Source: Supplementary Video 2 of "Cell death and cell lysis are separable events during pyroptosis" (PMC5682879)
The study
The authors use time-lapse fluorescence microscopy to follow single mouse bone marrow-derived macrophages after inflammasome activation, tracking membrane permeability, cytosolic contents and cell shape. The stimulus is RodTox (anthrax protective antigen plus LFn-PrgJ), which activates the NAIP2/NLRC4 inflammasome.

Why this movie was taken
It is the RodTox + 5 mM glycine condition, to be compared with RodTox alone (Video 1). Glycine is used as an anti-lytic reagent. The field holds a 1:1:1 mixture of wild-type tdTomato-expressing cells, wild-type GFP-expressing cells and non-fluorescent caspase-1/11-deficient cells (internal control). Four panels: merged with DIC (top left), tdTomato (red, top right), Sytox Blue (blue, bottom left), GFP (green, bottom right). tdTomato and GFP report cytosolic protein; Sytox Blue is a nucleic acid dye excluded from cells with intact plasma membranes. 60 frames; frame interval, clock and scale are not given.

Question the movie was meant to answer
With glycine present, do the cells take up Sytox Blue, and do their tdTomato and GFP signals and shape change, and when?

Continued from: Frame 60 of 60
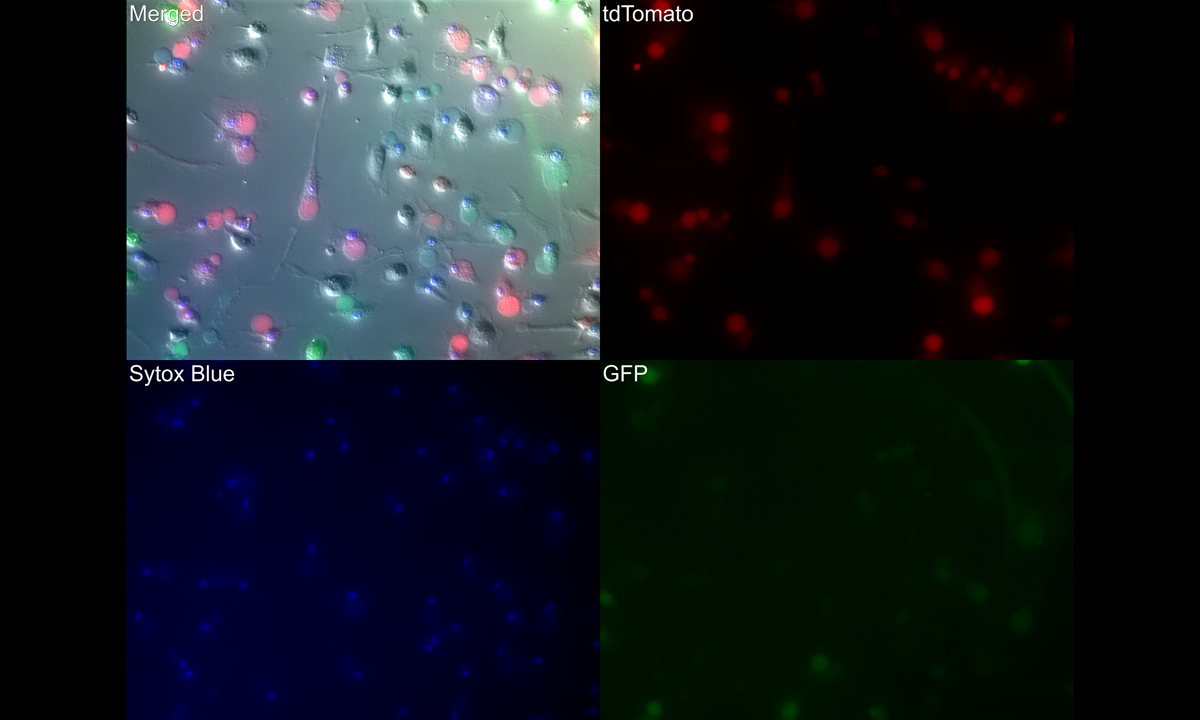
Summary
RodTox delivers PrgJ to the cytosol. From other work, NAIP2/NLRC4 then activates caspase-1, and cleaved gasdermin D forms plasma membrane pores; glycine leaves these steps alone but prevents NINJ1 clustering and final rupture, leaving ballooned cells [PMC9754625]. The movie shows the consequences, not these molecules. It has no clock, so times are frame numbers.

Through frame 8, macrophages exclude Sytox Blue, although some spread cells, including non-fluorescent ones, contract modestly. The first nucleus stains at frame 11. About seven are stained by frame 16, two dozen by 24, thirty by 32 and forty-five by 60, so the fastest spread is in frames 17–24.

Each cell follows its own schedule: dye enters, then cytosol gathers in one or more swelling balloons within one to several frames, probably as water follows solutes through pores and lifts membrane off the cortex. Most tdTomato balloons persist to frame 60, as expected if glycine holds back rupture; two fade away gradually. Many GFP cells dim slowly after staining. A few wild-type cells never stain. No resident non-fluorescent cell could be identified among the stained ones (the one reporter-less stained body drifted in at frame 15), supporting caspase-1/11 dependence.

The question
Yes, wild-type macrophages take up Sytox Blue with glycine present, starting at frame 11 and spreading cell by cell to frame 60. Shape changes clearly: cells round and balloon, usually after dye entry (the spindle cell stains near frame 31 and bulges by frame 36).

tdTomato moves into balloons and is largely retained: in most stained cells it declines no more over 20 frames than in unstained tdTomato cells. GFP falls to a median of about 40% of its pre-entry level 20 frames after staining, with a wide range, while unstained GFP cells do not fade.

Video 1, RodTox alone, shows the contrast: ten frames after dye entry cells typically keep only about 8% of tdTomato or 16% of GFP, often losing it within a few frames, and most are left as flat remnants with stained nuclei. Glycine therefore separates permeability from rapid loss of cytosolic protein, though incompletely. Neither movie gives its frame interval, and display scaling is unknown, so rates compare only roughly.

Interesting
1. GFP is lost more than tdTomato after dye entry. Bleaching does not explain it, because unstained GFP cells stay bright while unstained tdTomato cells fade. GFP is about half tdTomato's mass and might leak more readily, but gasdermin D pores of about 21 nm [PMC8748731] should be wide enough for both, so partial pores or pore opening and closing may matter. GFP is also more sensitive to acid, so a pH change could mimic leakage. The difference is firm here; its cause is a guess. Test: express both in the same cell, with a pH sensor, and measure released protein.

2. The spindle cell keeps its long processes after staining and swells at one end of its body, while other cells form several balloons. Local cortical attachment may decide where membrane lifts, and adhesions may outlast permeability. The observation is firm for this cell; the mechanism is a guess. Test: image F-actin, ezrin and adhesion markers, and perturb the cortex.

3. Permeabilization is strongly staggered among cells given the same toxin (frames 11–58), and a few wild-type cells never respond. Toxin uptake or the timing of inflammasome assembly could differ. The staggering is certain, its cause unknown. Test: track ASC specks or a caspase-1 reporter alongside labelled LFn-PrgJ, and measure the delay to dye entry in each cell.

